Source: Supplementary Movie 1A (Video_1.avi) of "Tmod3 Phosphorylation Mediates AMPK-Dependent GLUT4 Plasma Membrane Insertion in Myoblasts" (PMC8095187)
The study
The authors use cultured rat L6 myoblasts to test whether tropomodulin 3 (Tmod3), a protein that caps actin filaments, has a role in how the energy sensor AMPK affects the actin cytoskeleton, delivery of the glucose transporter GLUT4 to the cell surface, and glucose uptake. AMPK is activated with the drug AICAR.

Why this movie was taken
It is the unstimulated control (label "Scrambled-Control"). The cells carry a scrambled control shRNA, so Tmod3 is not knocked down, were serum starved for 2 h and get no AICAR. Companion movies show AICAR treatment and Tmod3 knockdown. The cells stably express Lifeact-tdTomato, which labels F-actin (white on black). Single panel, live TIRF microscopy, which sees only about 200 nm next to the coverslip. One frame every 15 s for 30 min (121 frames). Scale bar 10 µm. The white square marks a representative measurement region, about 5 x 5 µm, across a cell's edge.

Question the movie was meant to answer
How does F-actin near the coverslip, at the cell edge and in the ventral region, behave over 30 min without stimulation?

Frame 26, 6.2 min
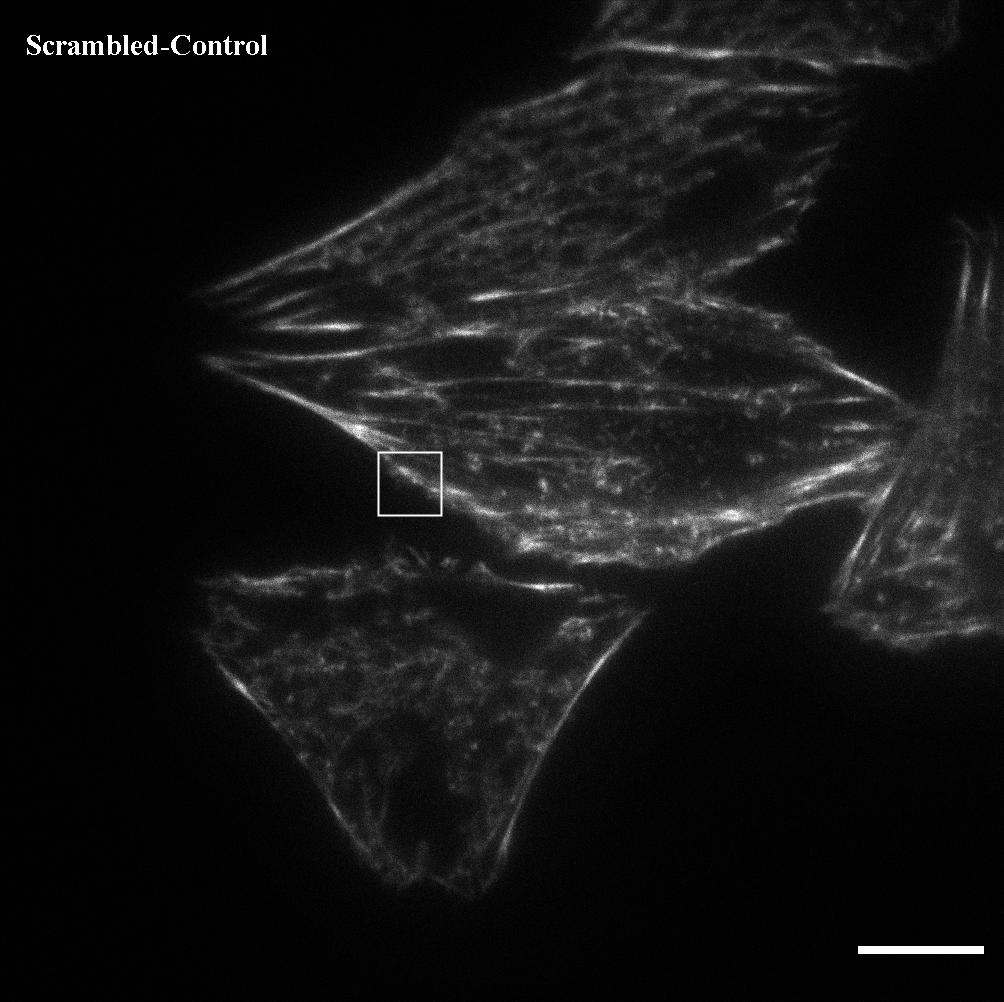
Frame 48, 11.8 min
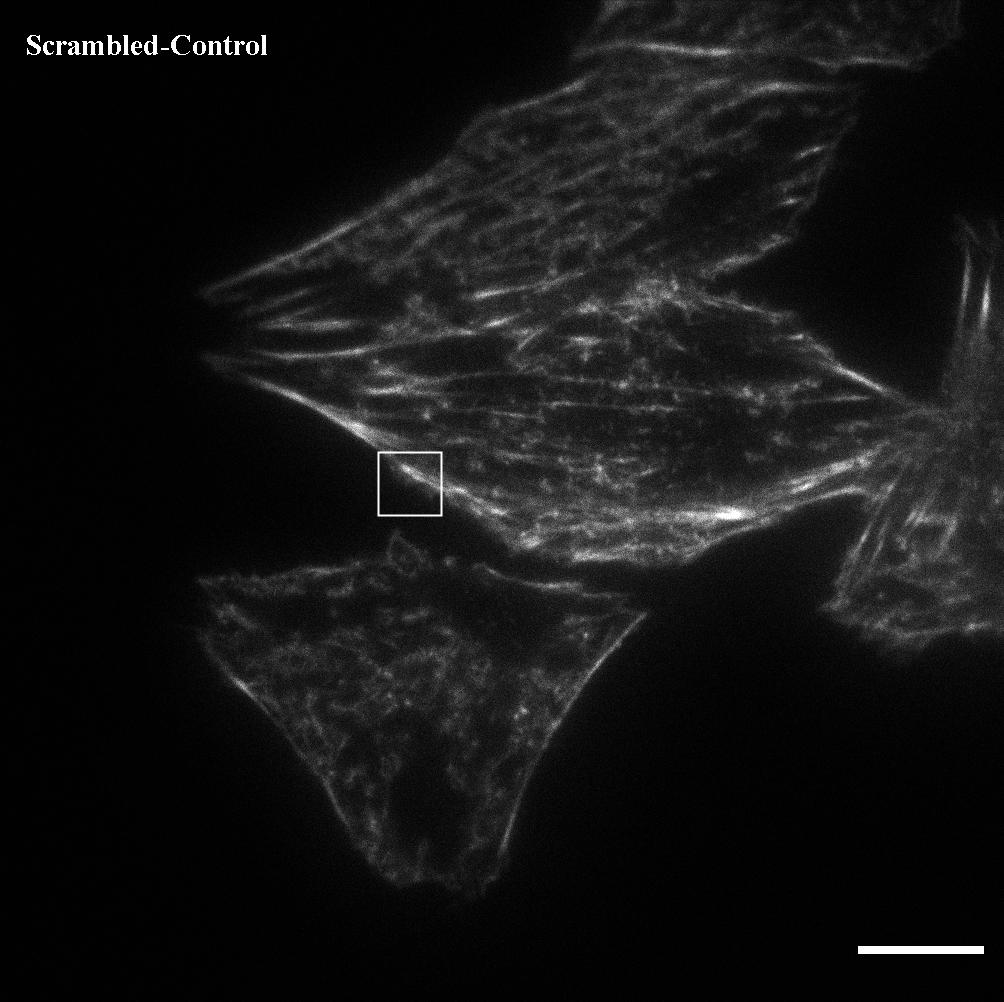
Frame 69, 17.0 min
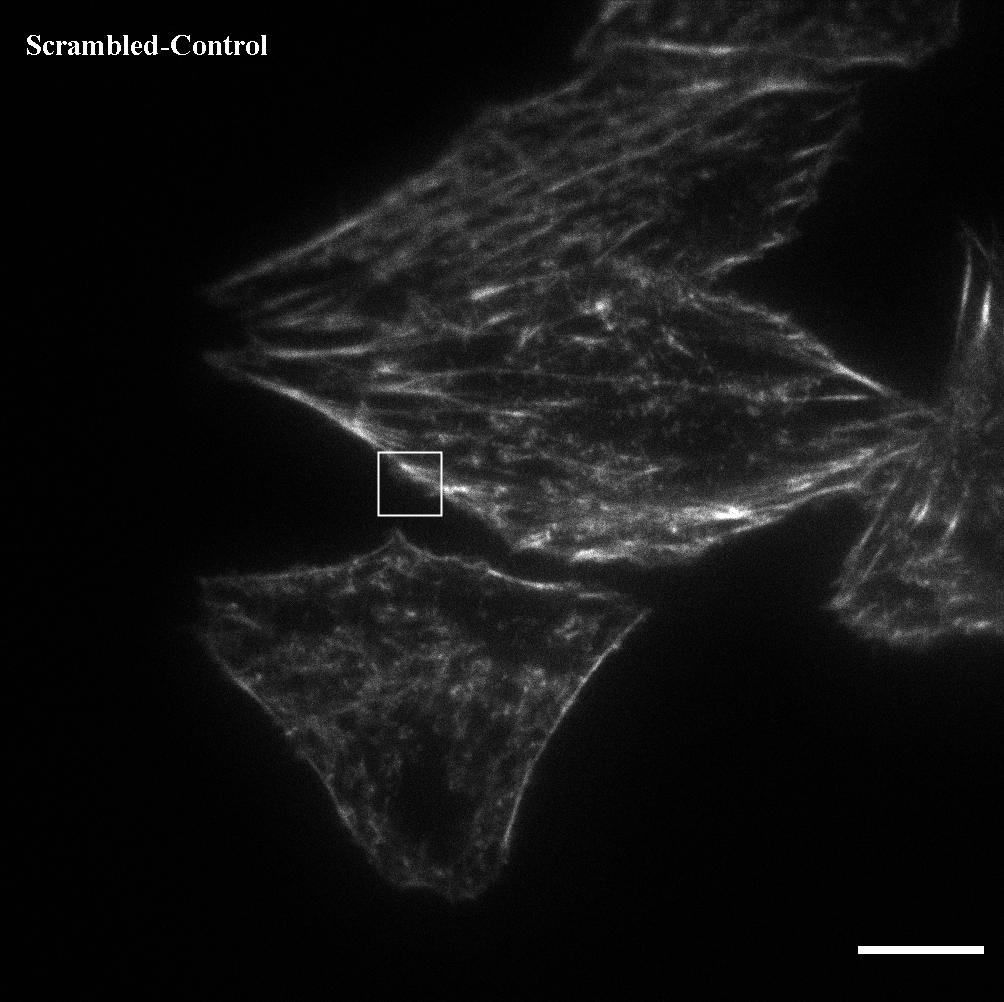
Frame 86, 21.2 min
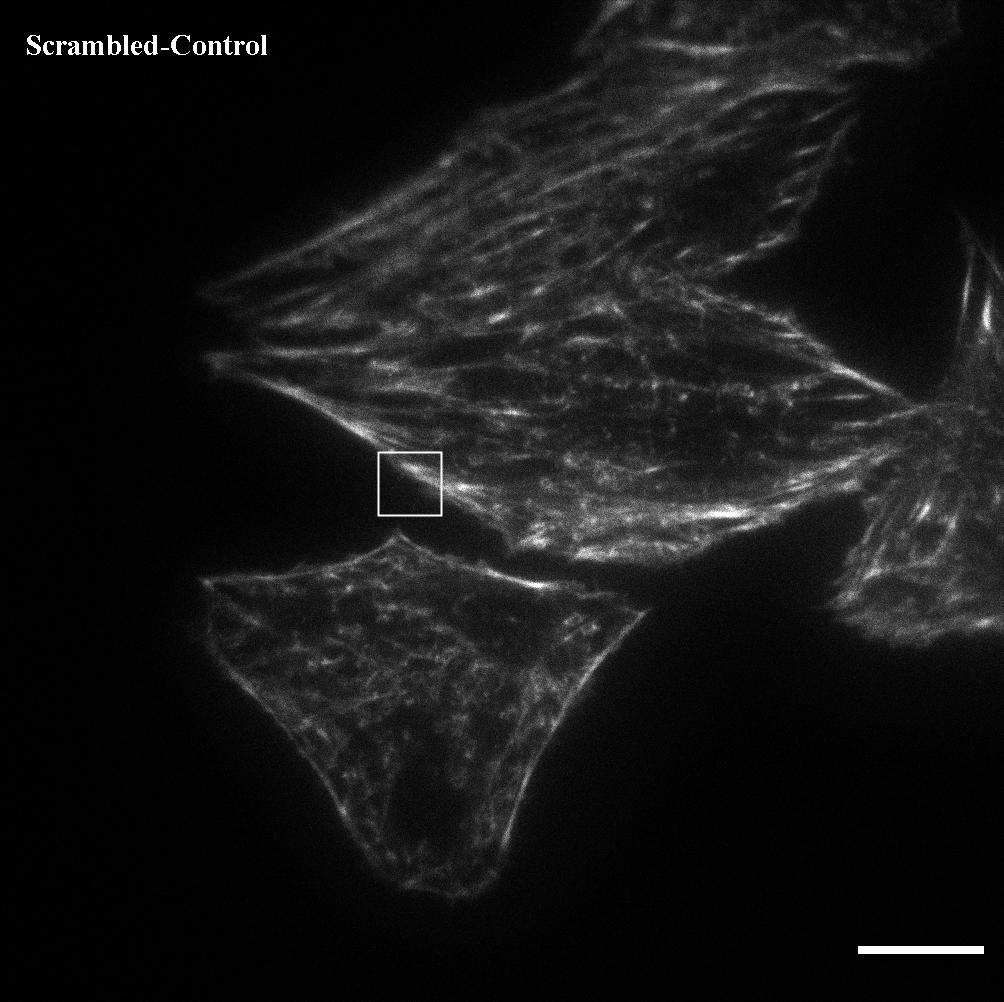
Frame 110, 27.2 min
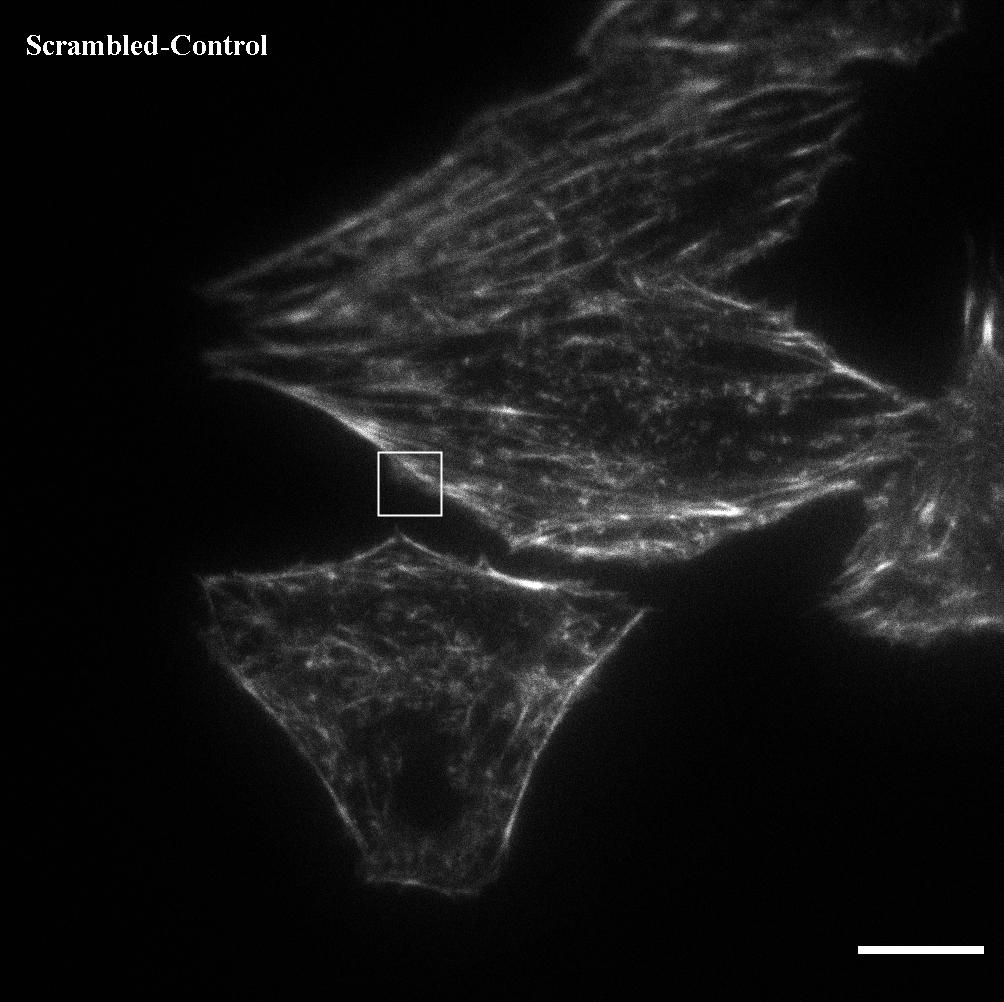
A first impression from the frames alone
Faint distal actin drops back in a step while the bright strand behind it keeps a smooth inward drift. Seen: in the kymograph a faint outer border stays nearly level for about the first 13-14 min. It then falls toward the cell over about 2-3 min and levels off again as a thin line until about 25 min. The step is roughly 2 µm when scaled against the bright strand's total 5 µm. Over the same minutes the bright strand shows no matching jump. Known: retracting edges can slide continuously or release adhesions abruptly. Inference: one extension may have two mechanically separate parts, a smoothly contracting bundle and a distal retraction fibre or membrane border held by an adhesion that lets go. The notes describe only the smooth retraction. The distal signal is faint and the cell is cut off by the field, so this needs checking.

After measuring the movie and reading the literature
Edge's apparent jump is two structures swapping
As one muscle-precursor cell slowly pulled in an arm, the faint actin film at the arm's tip dimmed within a few minutes while a slanted actin cable extended into the same place, so a single-line trace looked as if one border had jumped inward.

What cannot be tested comes first. The movie shows actin only, in one event in one cell cut off by the field. Whether the faint tip film withdrew, lifted or dissolved, and whether an adhesion let go, is unknown.

The cell slowly draws in an arm containing two bright actin bundles. Beyond them lie dim film and fine tips. On the reader's line the outer border does fall: at x=988 it goes from about y 216 to 238 between frames 59 and 67, about 1.7 µm, and then stays level. The bundle behind does not jump; its centroid moves at 0.106 µm/min during the step and 0.110 after it.

It is not one border stepping back as a unit. Across 22 columns, between 4 and 11 move 12 px or more, depending on threshold, while columns 966-978 move only 3-9 px. Two things happen together. The right-tip film falls to 0.47 of its level; of 1405 dim blocks in the field only 1 is as low, so this is neither bleaching nor focus. And a slanted strand, visible near the left tip since about frame 41, appears in 3 of 3 sampled columns at x 983-989, where it was not detectable before. Its bright part travels about 0.49 µm/min along the strand. The thin level line is therefore a different object from the earlier border.

Several measurements limit this. At threshold 12 the retreat reaches x about 1000, so a broader edge retreat is involved. The left tip dims too, to 0.72. Border displacements in as many columns occur in 10-16 of 70 other windows, so border position alone does not mark this moment. The strand's speed is twice that of dorsal-fibre growth in PMC4714978.

Mechanical separation is not supported: a dim film need not load the bundles. Later, as left-tip signal fades, the left bundle speeds up, a hint of coupling, but one correlation with an imperfect tracker.

The exact swap was seen in 0 of 5 companion movies, thinly sampled. WT-Control (1 of 5) shows a relative: an edge retracting up to 3.6 µm in 3 min on 1 of 5 lines, leaving a fixed fibre.

The source paper shows small stills and intensity curves, and does not discuss this. Edge collapse leaving bundle-supported edges is known (PMC2684528). I judge this an ordinary retraction event, misread as one jumping border because one line was sampled.

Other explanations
1. Single distal border held by one adhesion that lets go and moves as a unit (reader's inference, about 10%). Against: uneven displacement (3-9 px at x 966-978, 21-22 px at x 988 at threshold 8 and 12) and a new ridge appearing at x 983-989. For: at threshold 12 the retreat covers 11 of 22 columns. Adhesion release itself: not testable.
2. Mechanically separate distal and proximal parts (about 10%). The bright bundle not jumping is compatible but is no proof of independence. A hint against: left-tip signal falls from 14.7 (f91) to 3.4 (f104) as left-bundle inward speed rises from 0.06-0.07 to 0.15-0.46 µm/min by two measures. One correlation; the larger figure includes an abrupt tracking jump near 25.5 min.
3. Film disassembles in place or lifts above about 200 nm rather than withdrawing (about 35%, overlaps with the best explanation). Not separable.
4. Strand as dorsal-type fibre elongating (about 35%, overlaps). Its about 0.49 µm/min is twice the about 0.25 µm/min in PMC4714978, which counts against simple polymerization at that rate; sliding or sinking into the TIRF field are alternatives.
5. Pre-existing strand merely uncovered by film loss (about 10%): ridge contrast was near zero at x 983-989 beforehand, though haze could hide a weak strand.
6. Focus, bleaching or drift (<5%): dim blocks elsewhere have median ratio 1.12; shifts 0.1 px or less. A purely local change of height is rival 3.

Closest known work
Nearest: PMC2684528 (passages opened): protrusions retract within minutes when nascent adhesion is weak, and collapsed edges are supported by F-actin bundles and focal adhesions. Same: edge collapse with a bundle-supported edge. Differs: Nudel/FAK perturbation in ECV304 cells. Left as new: only the sequence in one unstimulated L6 cell.
PMC4714978 (passages opened): dorsal stress fibres elongate from adhesions at about 0.25 µm/min in U2OS. Same: bundle extending from a peripheral anchor. Differs: about half the speed here, adhesion identified.
PMC4167701 (passages opened): lamellipodial protrusion-retraction cycles around filopodia adhesions with circumferential stress fibres. Same: sheet retracting beside attached shafts. Differs: spreading fibroblasts.
PMC6635457 (passages opened): Lifeact edge tracking, median retraction 12.8 nm/s (about 0.77 µm/min by my conversion), near the apparent about 0.9 µm/min here. Differs: Cos7.
PMC3086868 (passages opened): adhesion and keratocyte shape; distant.

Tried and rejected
My first statements that the step was confined to x 982-990, that film loss was on the right side only, and that film loss uncovered the strand did not survive the check: extent depends on threshold, left tip dims too, and the strand was not detectable at x 983-989 beforehand. Drift (0.1 px or less), bleaching and whole-field focus (1405 dim blocks) rejected. A lead-edge tracker along the oblique line jumped between strand and right-tip signal and was discarded. The first-appearance detector also fired early at x 989 and 992 (f42, f45) on the right-tip signal, so contrast averages are used there. Piecewise-line fits of bundle tops fitted the left bundle poorly. Scale-bar detection in the frame failed. Some companion-movie lines were uninformative because protrusions passed in and out.

